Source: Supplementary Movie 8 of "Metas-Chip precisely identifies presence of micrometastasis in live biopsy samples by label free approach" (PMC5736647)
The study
The authors place unprocessed tumour or lymph node samples over human umbilical vein endothelial cells (HUVECs) and record, optically and electrically, how cells from the sample interact with them. On the chip, single HUVECs cover sensing electrodes.

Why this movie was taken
It belongs to the part on immune cells. The text links it to patient ID 43, whose lymph node cells were taken by fine needle aspiration (FNA); an opening caption reads "Malignant cancer patient's FNA". Live cells are filmed by light microscopy in a single panel. No fluorescent marker is mentioned for this movie; the purple-brown colour appears to be only the look of the image. Labels with arrows, some rotated, name a HUVEC (red), a "Metastatic cell" (yellow) and a "WBC" (white blood cell, white). Other cells are not individually identified. A sliding orange marker shows progress along a bar ending at 6:00, probably hours, though the unit is not printed. Frame interval and scale are not given.

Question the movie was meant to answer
How do the white blood cell, the cancer cell and the HUVEC behave towards one another over time, and does the appearance of any of them change?

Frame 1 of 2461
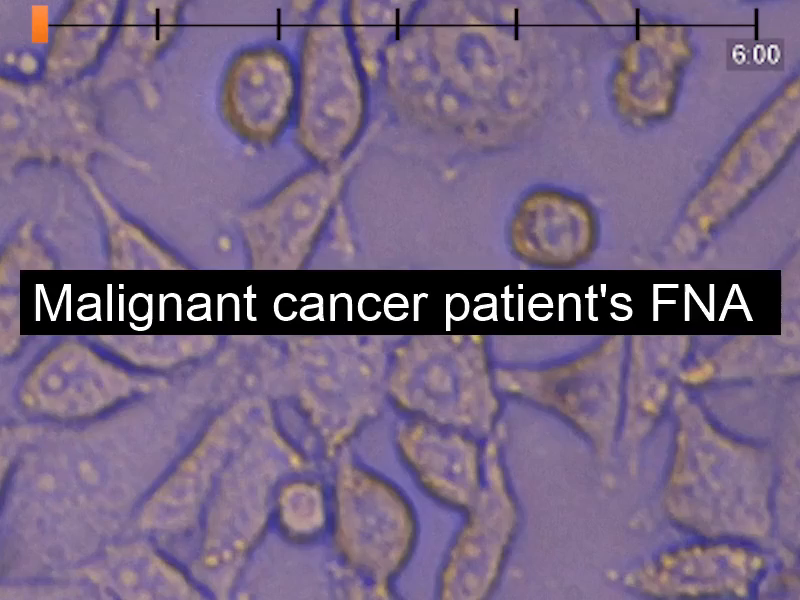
This is a co-culture of human umbilical vein endothelial cells with unsorted cells drawn from a cancer patient's lymph node. Endothelial cells normally anchor to a surface through integrins, spread by pushing out actin-rich protrusions, and join at VE-cadherin junctions into the vessel lining. White blood cells crawl over such a lining and inspect other cells by touch, and metastatic cells may adhere to it or push endothelial cells aside. The experiment asks which of these contacts form here, and whether a white blood cell's contact changes the cancer cell or the HUVEC.

At the start, most cells are attached and spread but have not sealed into a monolayer: spindle-shaped and polygonal cells extend thin processes, touch in places and leave bare substrate between them. Several show clear nuclei with nucleoli and look intact. A few cells are rounded with strongly refracting edges, so they are thicker and less spread; they could be recently settled sample cells, cells entering mitosis or cells losing adhesion. One much smaller round cell sits between elongated neighbours and has a size relative to them that would suit a lymphocyte, but that is a guess. No cell is labelled yet, so shape alone cannot separate HUVECs from tumour cells, and a single frame cannot show migration or attack.

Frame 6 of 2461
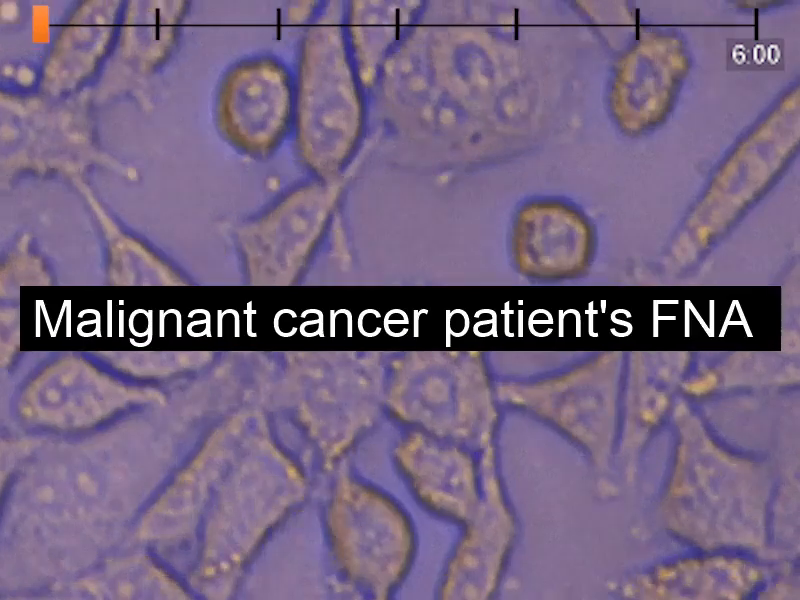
The small round cell leaves its place between two spread cells, so it was not firmly anchored there. Its neighbours stay put, and the spread cell beside it now shows a pointed edge where the round cell sat; this edge may have advanced or merely been uncovered. If the frames are evenly spaced over six hours, the interval is under a minute. A lymphocyte crawling several micrometres to tens of micrometres per minute might manage this only at its fastest, so a weakly adherent cell drifting off is at least as likely. Its path was not captured, and the caption hides part of the culture.

One thicker, poorly spread cell changes from a ragged outline to a smoother oval, probably as actomyosin contraction and membrane tension draw in surface protrusions. The other rounded cells show no clear spreading or division, and the elongated cells keep their contacts. The brief encounter leaves no visible damage, but without labels it cannot be called immune inspection.

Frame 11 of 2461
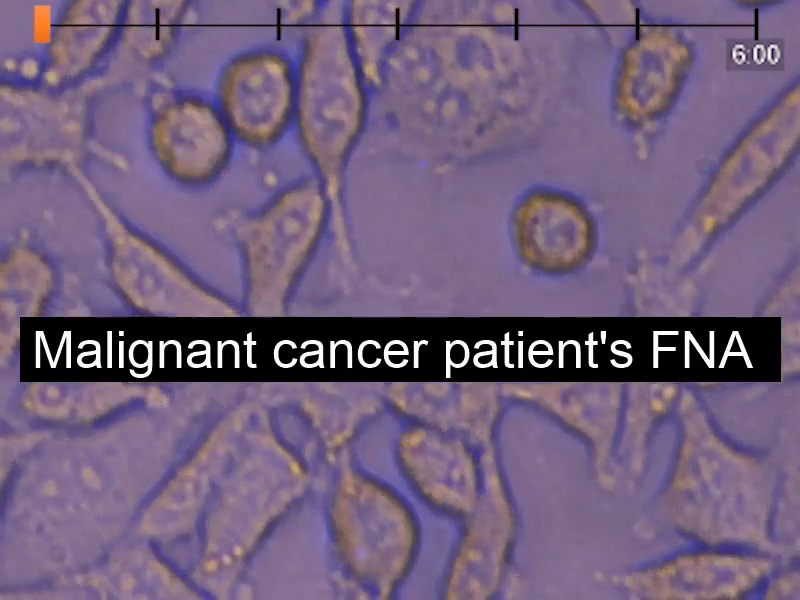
A loose round cell has joined the attached culture, coming to rest against or very near another rounded cell. Its neighbour keeps its size, so the newcomer is unlikely to be a daughter from division. It appears fully formed within a few frames, which suggests settling or drifting through the medium rather than crawling, and makes drift more plausible for the small cell lost earlier. It is about as large as its neighbour, so it does not look like a small lymphocyte, but it could be a tumour cell or a detached HUVEC.

Beside it, a triangular spread cell loses the thin process it had laid across a spindle-shaped neighbour and its tip becomes blunter, while the neighbour's slender tail now stands clear. Probably adhesions released and actomyosin tension pulled the process back. The process was withdrawing by the time the round cell was seen, and no contact between them is visible, so nothing shows that the newcomer caused it. The two spread cells remain close and intact.

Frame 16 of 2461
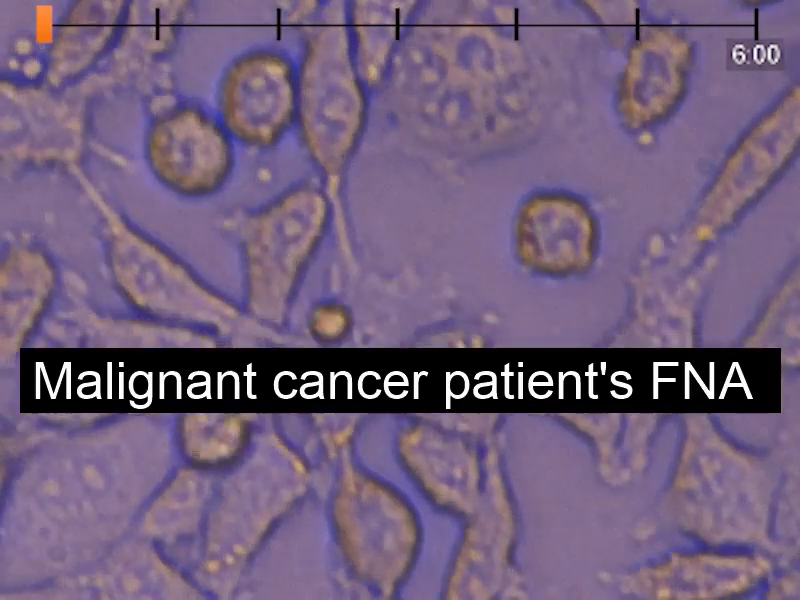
Loose round cells are still reaching the attached culture. A small, bright, strongly refracting cell now lies beside the base of the triangular cell, near its spindle-shaped neighbour. It is about half the diameter of the larger rounded cells, so a lymphocyte is plausible, and it could be the small cell lost earlier, though the caption may have hidden its approach. A larger round cell also lies over the border of spread cells where none was visible before. Both arrive within a few frames and are already round, which again favours drifting or settling over crawling, and nothing yet shows that either has adhered.

The isolated rounded cell becomes squarer and one cell of the rounded pair more ragged, probably through cortical actomyosin contraction and small blebs or ruffles. Neither is touched by the small cell, so immune contact is not needed to explain this. The triangular cell keeps its spread shape beside the small one, with no visible damage.

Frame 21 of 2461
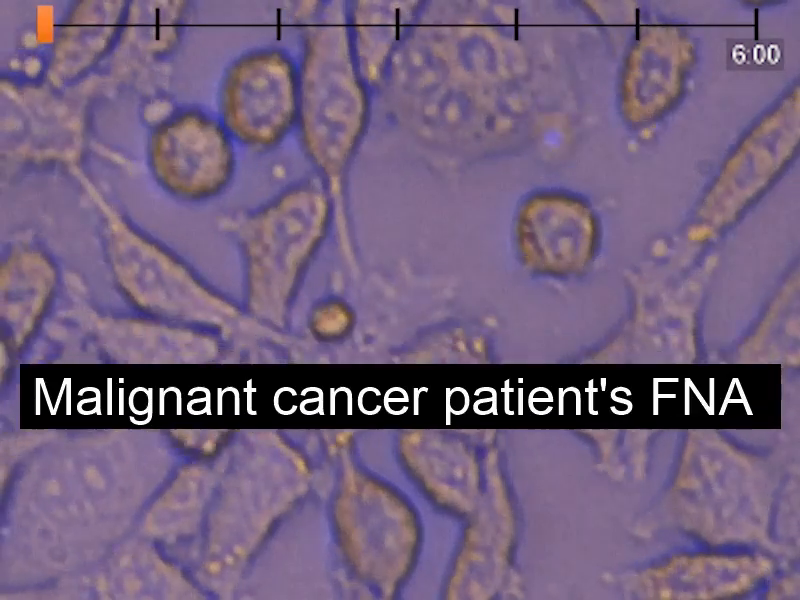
The newly arrived cells now differ in how firmly they are held. The small refracting cell stays beside the triangular cell's base with almost no displacement and remains round, so it has come to rest, perhaps through weak adhesion, without visibly flattening or polarising to crawl. In lymphocytes, selectin and integrin bonds can hold a cell before it spreads, but settling under gravity would look the same. The triangular cell keeps its outline, so there is still no sign of a response.

The larger round cell shifts by a fraction of its diameter while the spread cells beneath it stay in place, suggesting that it is loosely attached and is being nudged by fluid or its own contractions. The ground where it first lay was bare and uncovered a few frames before, so it did arrive there, although it may have come only a short way from beneath the caption.

The rounded cell with the ragged margin smooths again, consistent with short-lived ruffles or blebs being retracted by cortical actomyosin, and not a steady progression toward death.

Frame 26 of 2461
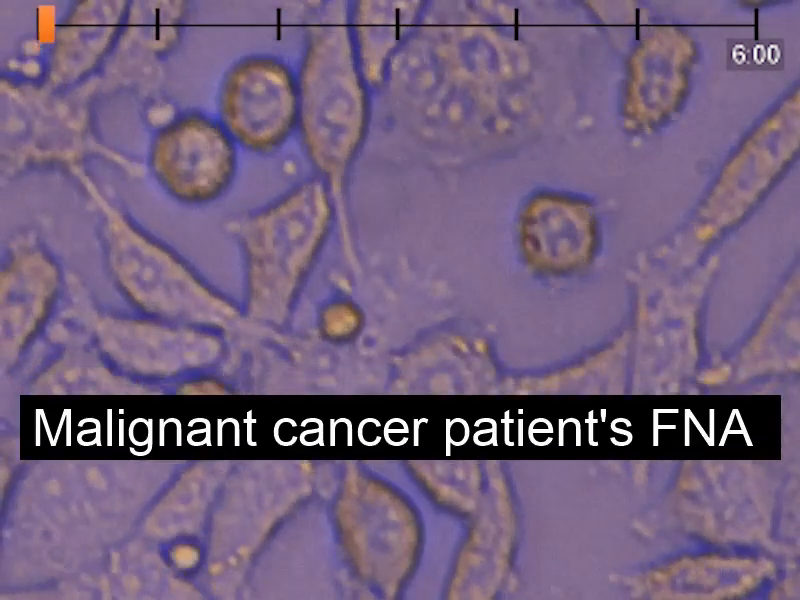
The small refracting cell is still only loosely held: it shifts by about a fifth of its diameter away from the triangular cell's base. A pale, elongated structure beside it is now brighter. This could be a protrusion, as in a lymphocyte starting to polarise, or debris it touches; the cell body stays round, so crawling is not shown. A second, smaller refracting body now lies over the spread cells lower in the culture, where none was visible before. It may be another sample cell or an apoptotic fragment.

The triangular cell's upper border straightens between sharper corners, as expected when peripheral adhesions hold a membrane under actomyosin tension. It is re-anchoring, so its earlier withdrawal was not the start of rounding up or death.

The oval, poorly spread cell turns ragged again without touching either small body, probably through renewed ruffling or blebbing. This supports intrinsic, reversible cortical activity; immune attack is not evident.

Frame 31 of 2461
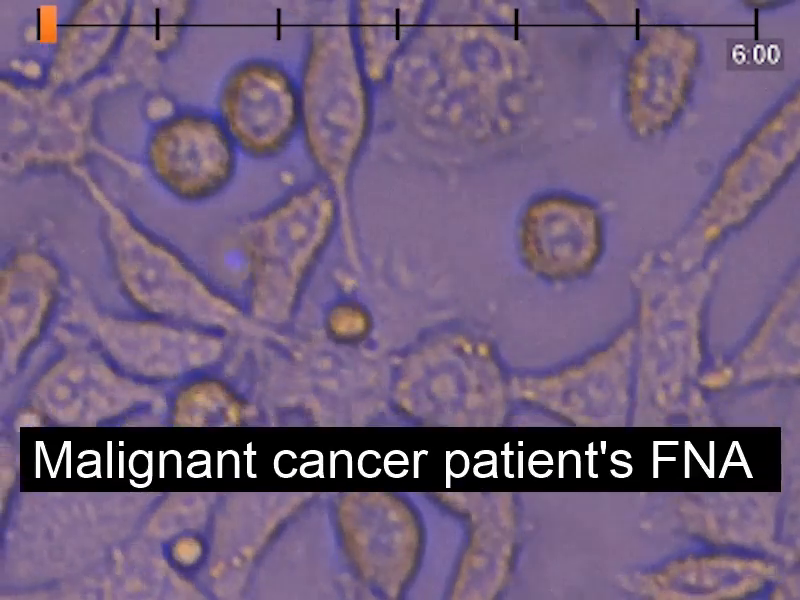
Another loose body is probably reaching the culture from the medium: a blurred bright spot with a faint halo now lies beside the triangular cell's side margin, as expected of a small round cell or fragment still above the plane of focus. The sharp corner the triangular cell had there is no longer distinct. It may have withdrawn or simply be veiled by this body, while the cell's opposite margin and its base stay anchored.

The small refracting cell shifts slightly further from the triangular cell and becomes a little oval. The pale structure beside it moves about as far, which favours a physical link, perhaps a protrusion or stuck debris, over chance proximity. Weak tethering or early polarisation could explain this; one small step does not establish crawling.

The isolated rounded cell and the oval one smooth their margins again, continuing the reversible cortical activity. The large round cell now partly uncovered by the caption remains thick and granular, so it has not spread. No immune damage is evident.

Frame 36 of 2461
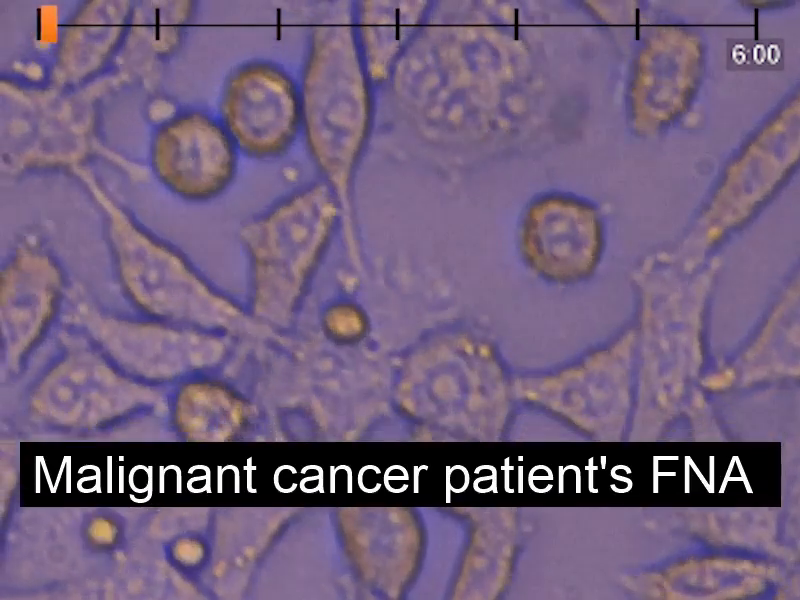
Unattached material is still moving over the anchored cells. The blurred body beside the triangular cell is gone within a few frames, and the cell's sharp side corner is visible again, so the body had veiled that corner; the adhesion there need not have withdrawn. Its brief stay suggests it drifted through the medium above the cell without binding.

Lower in the culture, another small refracting body now lies near the one that came to rest earlier. It could be the same drifter after settling, a separate small sample cell or an apoptotic fragment, since its path was not captured. Its older neighbour holds position, so it is resting there or weakly adherent.

The small refracting cell near the triangular cell's base barely moves and stays compact, while the pale structure beside it does not clearly follow. This weakens my case for a physical link, and neither crawling nor spreading is evident. The large granular round cell, now better exposed, keeps a ragged margin on one side, probably ruffles or blebs, without flattening. The spread cells keep their contacts.

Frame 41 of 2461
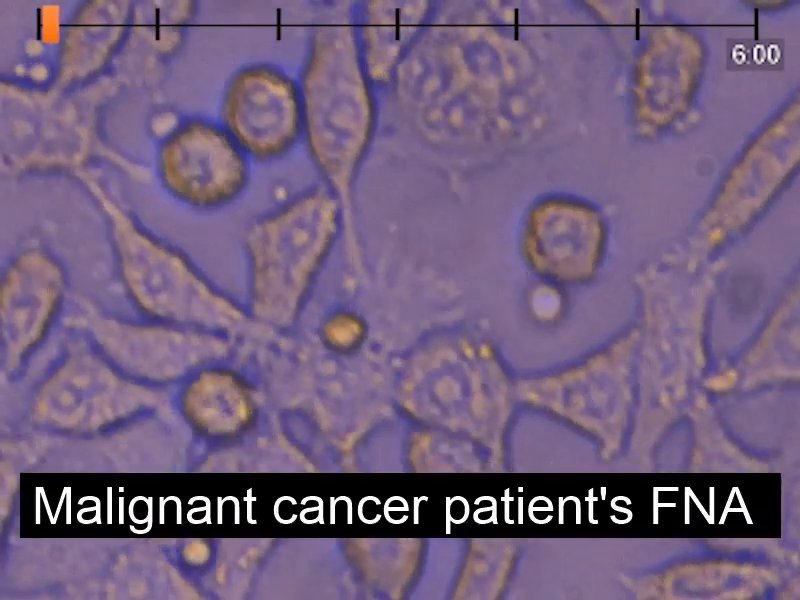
The loosely held cells keep shifting over a stable endothelial-like network. A pale, blurred round body now lies against or just above the isolated rounded cell, where none was visible before. Its soft halo and sudden arrival suggest something drifting above the focal plane, though a bleb pushed out by that cell is possible. The rounded cell becomes more angular at about the same time; it has done this before without a neighbour, so intrinsic cortical contraction remains the simpler explanation.

The large granular round cell draws in its ragged side and moves slightly, and its newly exposed lower margin confirms that it is still thick and round. It is probably retracting ruffles or blebs while only weakly attached. The small refracting cell slips by about a sixth of its diameter past the triangular cell's base, without getting farther from it, and stays compact, so neither spreading nor directed crawling is evident. Beneath these cells, the central spread cell keeps its concave edges between anchored processes, showing no retreat from contact.

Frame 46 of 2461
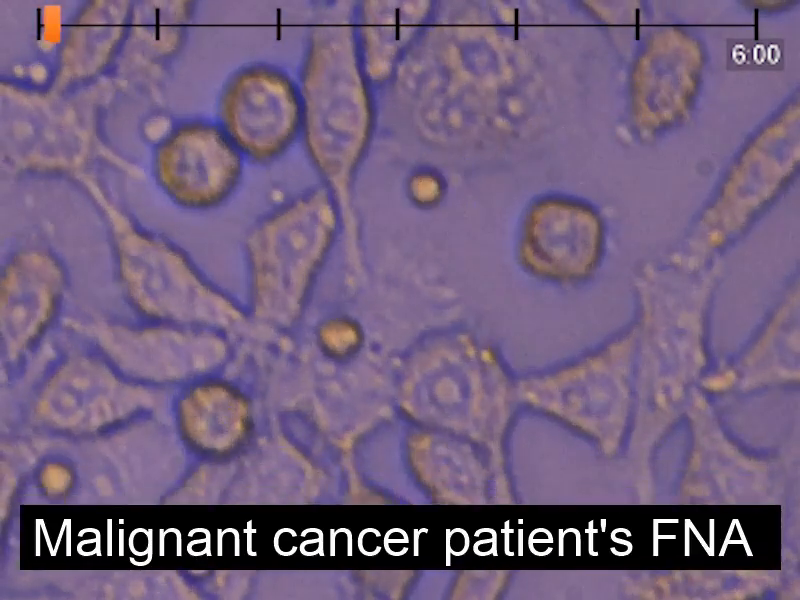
The unattached sample material keeps moving over the anchored cells. The pale body beside the isolated rounded cell is gone, and that cell keeps its squarish outline without a scar or remnant, so the bleb I allowed for is now unlikely and a passing drifter fits better. A small refracting body of similar size now lies in focus on open ground between the spindle cell's tail and the isolated cell. It may be the same drifter after settling, but its path was not captured. Another lies at the lower left, where the caption may have partly hidden it.

The large granular round cell and the small refracting cell both slip in roughly the same direction, while the spread cells beneath them hold their processes. This shared motion favours fluid drift of weakly bound cells over independent crawling. Both stay round, so neither is spreading. The oval cell's margin is somewhat smoother but still carries bleb-like bodies at one pole, so its cortical activity is continuing.

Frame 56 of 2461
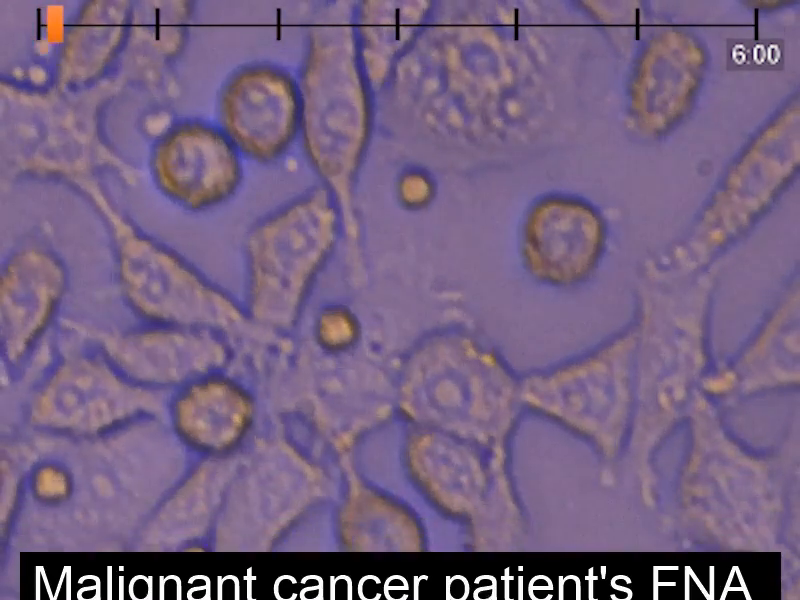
The small cells remain loosely held, but they no longer move together, which weakens my earlier case for one shared fluid drift. The small refracting cell dips slightly away from the triangular cell's base, then returns past its starting point by about a quarter of its diameter. The small body on open ground instead creeps steadily sideways, toward the spindle cell's tail. Local currents and Brownian or tethered jostling could explain this; slow crawling is possible, but neither shows a clear leading edge.

The isolated cell rounds off its square corners, and the oval cell, which carries bleb-like bodies at one pole, stays ragged and then smooths. Neither visibly meets a small cell, so intrinsic actomyosin activity remains the likeliest cause.

A plump teardrop cell, uncovered from beneath the caption, reaches the central spread cell by a narrow process, so it is partly spread and may be contacting it. The anchored network shows no retreat.

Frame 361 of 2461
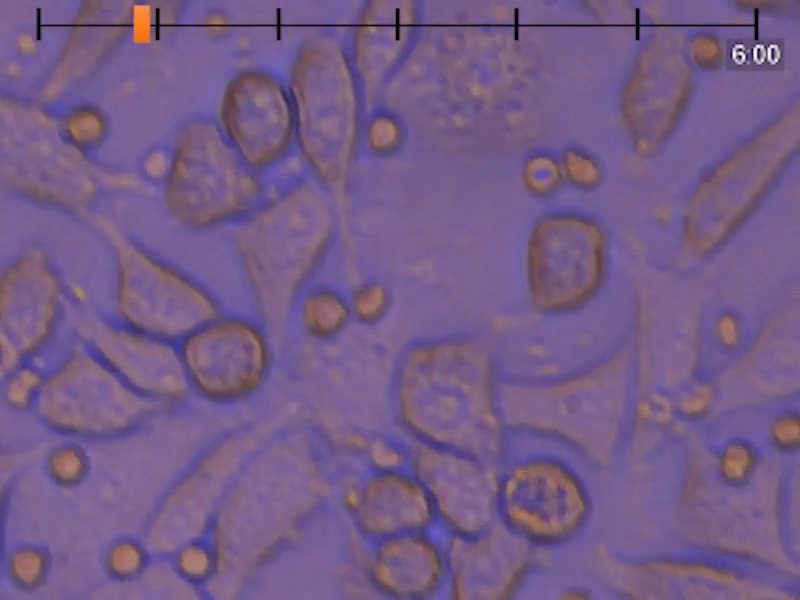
A cell in the attached population completes division, so this culture is alive and cycling. The plump teardrop cell draws in its narrow process, becomes a tight sphere, then elongates, pinches across its middle and leaves two daughters side by side. Cortical actomyosin would drive the rounding and its contractile ring the cleavage. Round-up to daughters takes well under an hour if the bar is in hours. I earlier read that process as partial spreading; it was being withdrawn before mitosis.

Early in the interval a large, thick round cell with vacuole-like spaces appears whole beside the central polygonal cell. It probably settled from the medium, and it stays there without spreading. One of the upper rounded pair holds its shape for most of the interval, then flattens late into a low, broad cell, as expected when integrin adhesions form.

More small cells accumulate. The one on open ground travels to the spindle cell's tail and stops beside the small refracting cell, where it becomes pointed. Directed travel, arrest and deformation now favour leukocyte crawling. A ring-like small body near the isolated cell, with a lobed small cell beside it, could be an erythrocyte, so not all small bodies need be lymphocytes. No killing is evident.

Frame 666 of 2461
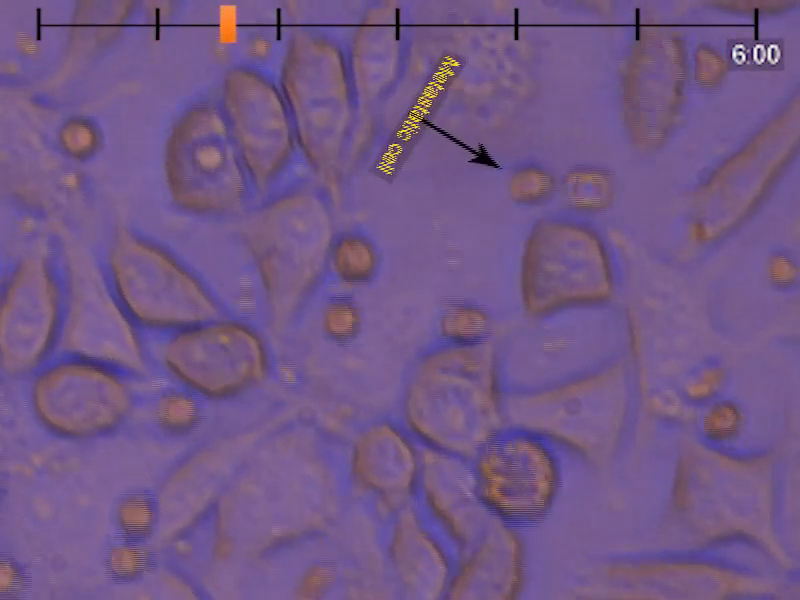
The authors' label now assigns a metastatic identity to a small, lobed cell about as wide as the ring-like body beside it, which may itself be an erythrocyte. That is small for a carcinoma cell and would equally suit a lymphocyte, so its identity rests on the label; size and shape cannot settle it. The cell is mobile and deformable: it leaves the ring-like body's side as a lobed shape, moves away, rounds, then returns to its opposite flank. Amoeboid, actomyosin-driven movement fits, although drift or an outside push could contribute.

Another small cell leaves the spindle cell, crosses open substrate in successive steps and reaches the central polygonal cell's border. This suggests leukocyte-like crawling, but its type is unknown. The pair near the spindle tail jostles, then separates late.

The daughters regain contact with the substrate, becoming a teardrop and a spindle, as integrin adhesions reform after mitosis. The dark cell of the upper pair also elongates, while its flattened partner now carries a small body on or inside it; attachment and uptake cannot be distinguished. No killing is evident.

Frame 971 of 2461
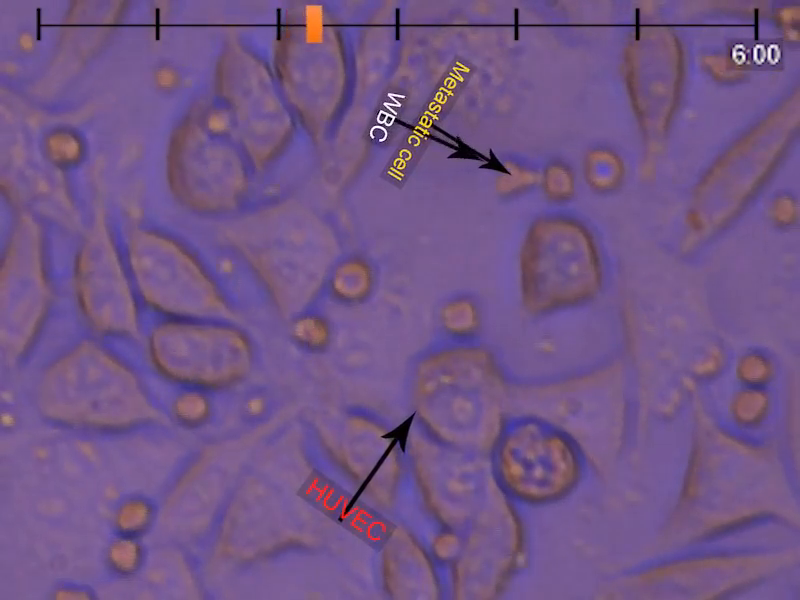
The white blood cell crawls to the labelled metastatic cell and passes to its other side. From beside the elongated cell it crosses about four of its own diameters, roughly a quarter of an hour if the bar is in hours, changing shape as it goes. This fits amoeboid, actin-driven migration, though one approach cannot prove chemotaxis. It squeezes alongside the tumour cell, then emerges with a narrow end still pointing back to it, probably a trailing uropod or brief adhesive tether. The tumour cell stays compact and nearly in place, without blebbing or bursting, so this looks like contact inspection without visible killing.

The labelled HUVEC, the central polygonal cell, keeps its spread shape and clear nucleus despite a small cell at its border. The teardrop daughter flattens and a nearby oval cell spreads into corners, so adhesion continues. The small body on the flattened upper cell shifts to that cell's border, making surface attachment likelier than uptake.

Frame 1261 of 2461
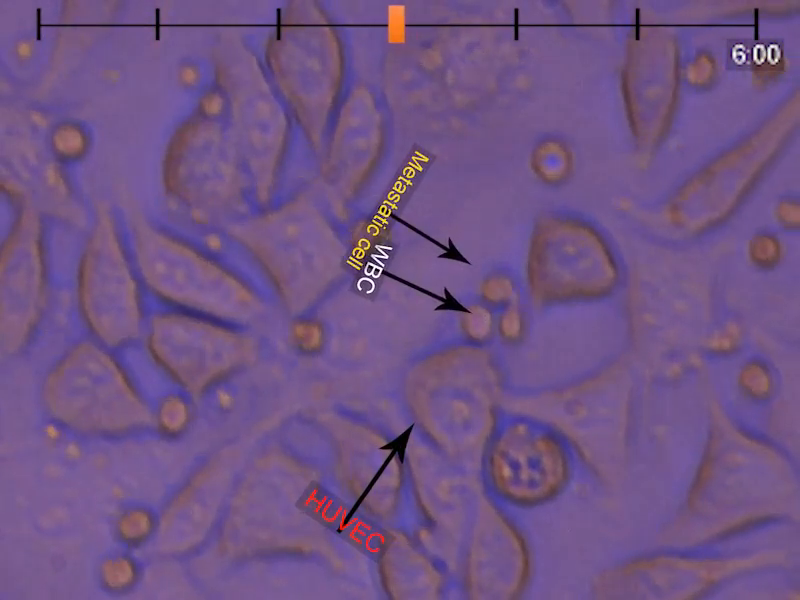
The white blood cell keeps hold of the metastatic cell for most of this interval, probably over half an hour, and appears to tow it toward the HUVEC. It repeatedly elongates with its narrow end on the tumour cell, which fits an adhesive uropod behind an actin-driven front. At first the pair and the untouched ring-like cell all shift the same way, so drift may contribute. The white blood cell then swings around and moves toward the HUVEC, and the tumour cell follows while the ring-like cell does not, which favours pulling. My earlier "brief" tether was therefore an understatement.

The pair ends beside the small cell already near the HUVEC's border. There the arrow is ambiguous, but continuity makes the cell with the curved tail the white blood cell. The tumour cell deforms without obvious blebbing or rupture, so killing is not shown. The HUVEC stays spread with a clear nucleus, while the oval cell and the isolated cell broaden, consistent with continued adhesion.

